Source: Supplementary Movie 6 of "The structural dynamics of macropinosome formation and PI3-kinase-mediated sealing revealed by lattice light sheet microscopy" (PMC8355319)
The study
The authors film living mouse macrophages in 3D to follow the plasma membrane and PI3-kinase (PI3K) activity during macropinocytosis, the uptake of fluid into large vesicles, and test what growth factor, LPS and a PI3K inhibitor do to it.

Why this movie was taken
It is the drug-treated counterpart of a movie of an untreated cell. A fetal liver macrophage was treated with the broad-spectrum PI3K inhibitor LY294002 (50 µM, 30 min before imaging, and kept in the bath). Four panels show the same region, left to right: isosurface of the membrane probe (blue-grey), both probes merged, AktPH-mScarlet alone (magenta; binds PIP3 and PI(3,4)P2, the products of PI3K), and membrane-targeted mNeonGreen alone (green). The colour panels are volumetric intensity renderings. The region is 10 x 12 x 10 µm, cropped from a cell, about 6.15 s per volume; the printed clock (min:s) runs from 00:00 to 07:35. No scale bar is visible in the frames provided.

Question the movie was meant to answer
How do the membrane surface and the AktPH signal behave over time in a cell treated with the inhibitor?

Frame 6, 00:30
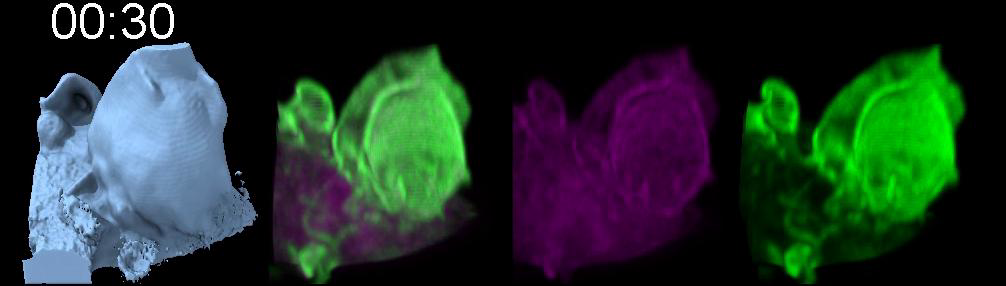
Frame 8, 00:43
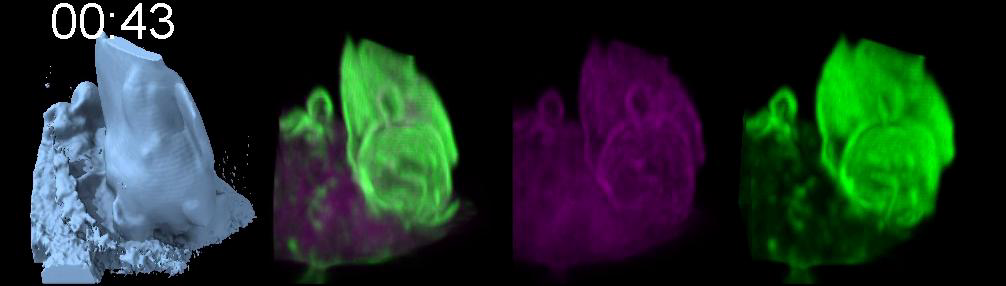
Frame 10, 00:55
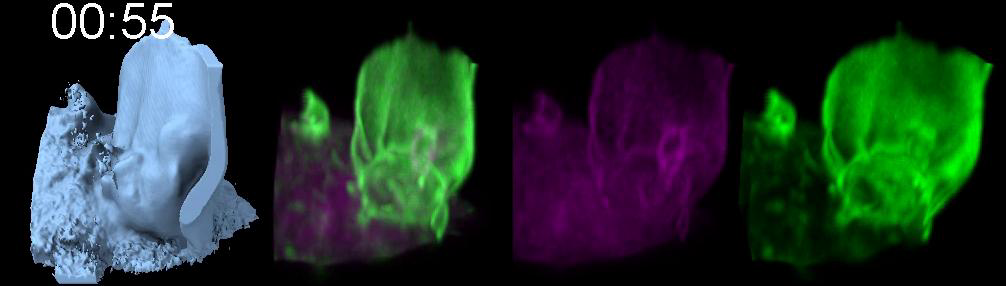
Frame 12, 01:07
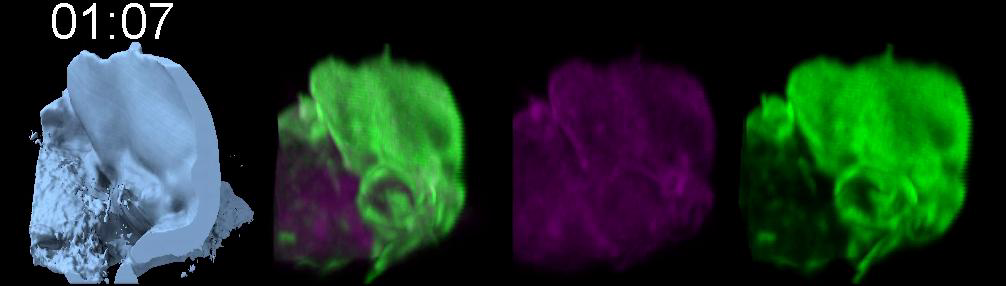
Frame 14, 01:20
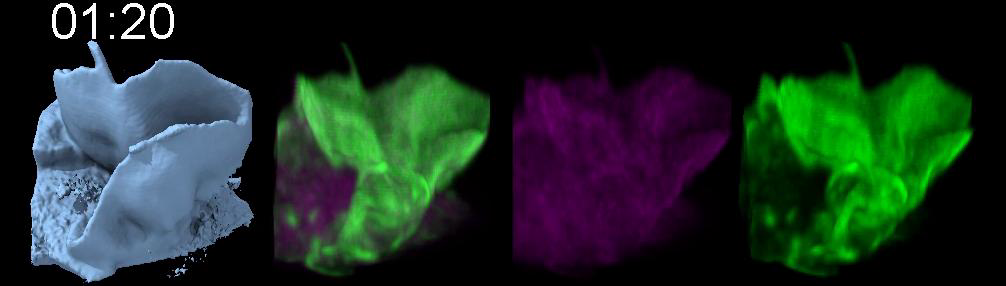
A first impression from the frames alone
A small AktPH-rich ring appears near a cup-mouth crease under the PI3K inhibitor, without matching membrane-probe enrichment. Seen: the crease at the mouth (00:30-00:36) smooths out, and a small closed ring appears near it at 00:43. The ring is clearest in AktPH at 00:49-01:01, tightens to a spot at 01:07, and is not distinct at 01:13. A dimpled bulge on the isosurface at 00:49-00:55 lies in about the same place. The membrane probe is hardly brighter there than in the surrounding sheet, so stacked membrane explains it poorly. The much larger compartment just below has only a faint AktPH outline at the same moment. Inference: a small pocket may have pinched off where rim membranes met, keeping or making PIP3/PI(3,4)P2 despite LY294002. Residual class I activity, a less sensitive PI3K, slow phosphatase turnover, or trapping in a tiny closed membrane could all do this. If real, a short local lipid pulse survives the drug at a possible closure site while large cups lack one.

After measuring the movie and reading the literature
Brief lipid-probe ring despite a PI3K-blocking drug
In one macrophage treated with a drug meant to stop PI3-kinase, a ring 1-2 micrometres wide lit up once, for about 20-30 seconds, with the probe for PI3-kinase's lipid products just under a closing slit in a membrane ruffle; whether it marks lipid on a small pocket or a thick rim of cytoplasm is not settled.

What cannot be tested here comes first: there are no optical slices, no fluid tracer and no binding-dead probe, so neither lipid nor sealing is shown. This is one event in one cell, and the only other LY294002 movie showed no clear case (0 of 1, at low sensitivity).

Macrophages treated with LY294002 still raise ruffles, but the source paper says they neither recruit AktPH to ruffles nor seal macropinosomes. This movie is its example, and for the large compartment that fits. A smaller event in the same ruffle goes unmentioned.

At 00:30-00:36 the isosurface shows a narrow slit near the top of the ruffle. It disappears, and a bulge with a small pit sits there at 00:43-00:55. At about this place an oval AktPH ring, 1-2 um across, appears, moves down with the ruffle, shrinks to a spot at 01:07 and is gone at 01:13. In a test that let every control position be searched as freely as the ring, it beat all 25 positions in each of frames 9-12, but not in frames 7, 8 or 13. The membrane probe rises too, by 29% at most, against 80% for AktPH; their ratio exceeds all 60 null placements in frames 9-11 but not in 7-8.

What it means is open. A pocket with weak residual PI3K lipid on its wall is my leading reading, at about 42%. A thick rim of cytosol is nearly as likely, about 38%. In frame 8 the AktPH-rich, membrane-poor area lies beside the ring (307 pixels against 31 on the wall), and in frame 9 it is split evenly; only by frames 10-11 does it sit mainly on the wall. The wall's mean brightness is no more than that of the brightest cell-body pixels, although its ridge exceeds them.

The same search found AktPH-bright ring-like objects in 14 of 14 sampled frames of untreated Movies 5 and 8, 2.6-7.2 times the cell median against 1.8-2.1 here. The ring is weaker than normal, which leaky inhibition would give, but by how much depends on the movie.

Fig. 3d-f uses this cell but skips from 00:24 to 01:13. Supplementary Fig. 2 shows another cell, 1 min after drug, with diffuse AktPH. A reviewer asked how complete the inhibition was. Nearest other work opened, PMC4310286, describes the normal AktPH spike and the LY294002 block of cup closure. What remains new is one such ring during drug treatment, worth checking in the raw volumes against the words 'eliminated' and 'completely'.

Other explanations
1. Thick cytosol-filled wall and neighbouring thickening around a fold or open pit, no lipid (about 38%). For: AktPH is cytosolic here; the isosurface bulges; cytosol gives a high AktPH/membrane ratio; an equally bright membrane-poor patch lies beside the ring in frames 8-9; the wall mean (84-95) is about the brightest cytosol (86-93). Against: the ridge itself (104-106) exceeds the body's 99.5th percentile (88-97), and the high ratio sharpens onto the wall by frame 11.
2. Pre-existing lipid trapped in slowly turning-over membrane (about 9%). Against: signal rises from frame 7 to 11 after at least 30 min of drug.
3. Stacked or edge-on membrane (about 8%). For: membrane probe rises 8-29% in frames 9-11. Against: AktPH rises 47-80%, and the paper describes its rendering as similar to maximum intensity.
4. Codec, bleaching or display artefact (about 3%). Against: seen in both magenta and merged panels over consecutive frames while the ruffle moves; bleaching is slow (mean 60 to 51).

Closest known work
PMC8355319 (source, opened): post-closure AktPH rings in untreated cells; same kind of signal, said to be absent under LY294002.
PMC4310286 (nearest other paper, opened by passages): AktPH spike after ruffle closure in M-CSF-stimulated macrophages; LY294002 blocks cup closure but not ruffle closure, and has other targets. No AktPH ring under the drug in the passages read.
PMC4179697 (opened by passage): review; PI3K inhibitors block macropinosome formation but not ruffling.
PMC13500832 (not opened, abstract only): some PI3K-aberrant cancer cells keep macropinocytic uptake under Pictilisib; different cells and drug.
Left as new: one AktPH-bright ring of this kind during LY294002 treatment.

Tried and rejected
A fixed panel offset failed (234 px overall, 251 px in frames 6-13) because of perspective; the merged panel with local matching was used. The first automatic ellipse fit returned nothing. Hand-set ellipses favoured the ring, so they were re-tested with a search-matched null, which kept frames 9-12 and dropped 7 and 8; the same search in frame 6 scored 22.7, above all 25 placements, before the ring is visible, probably from the large cup outline, so the score is not specific to small rings. A peak-contrast scan picked crop edges. A blob count in Movie 7 mixes ruffles, cytosol and three cells and neither supports nor refutes repetition. A small green ring in frames 12-13 could be the same pocket after AktPH loss, but identity was not established. High-ratio patches also occur elsewhere in the movie (up to 493 px, frame 26) and were not examined one by one. Six literature searches found no matching report; they cover titles and abstracts only.

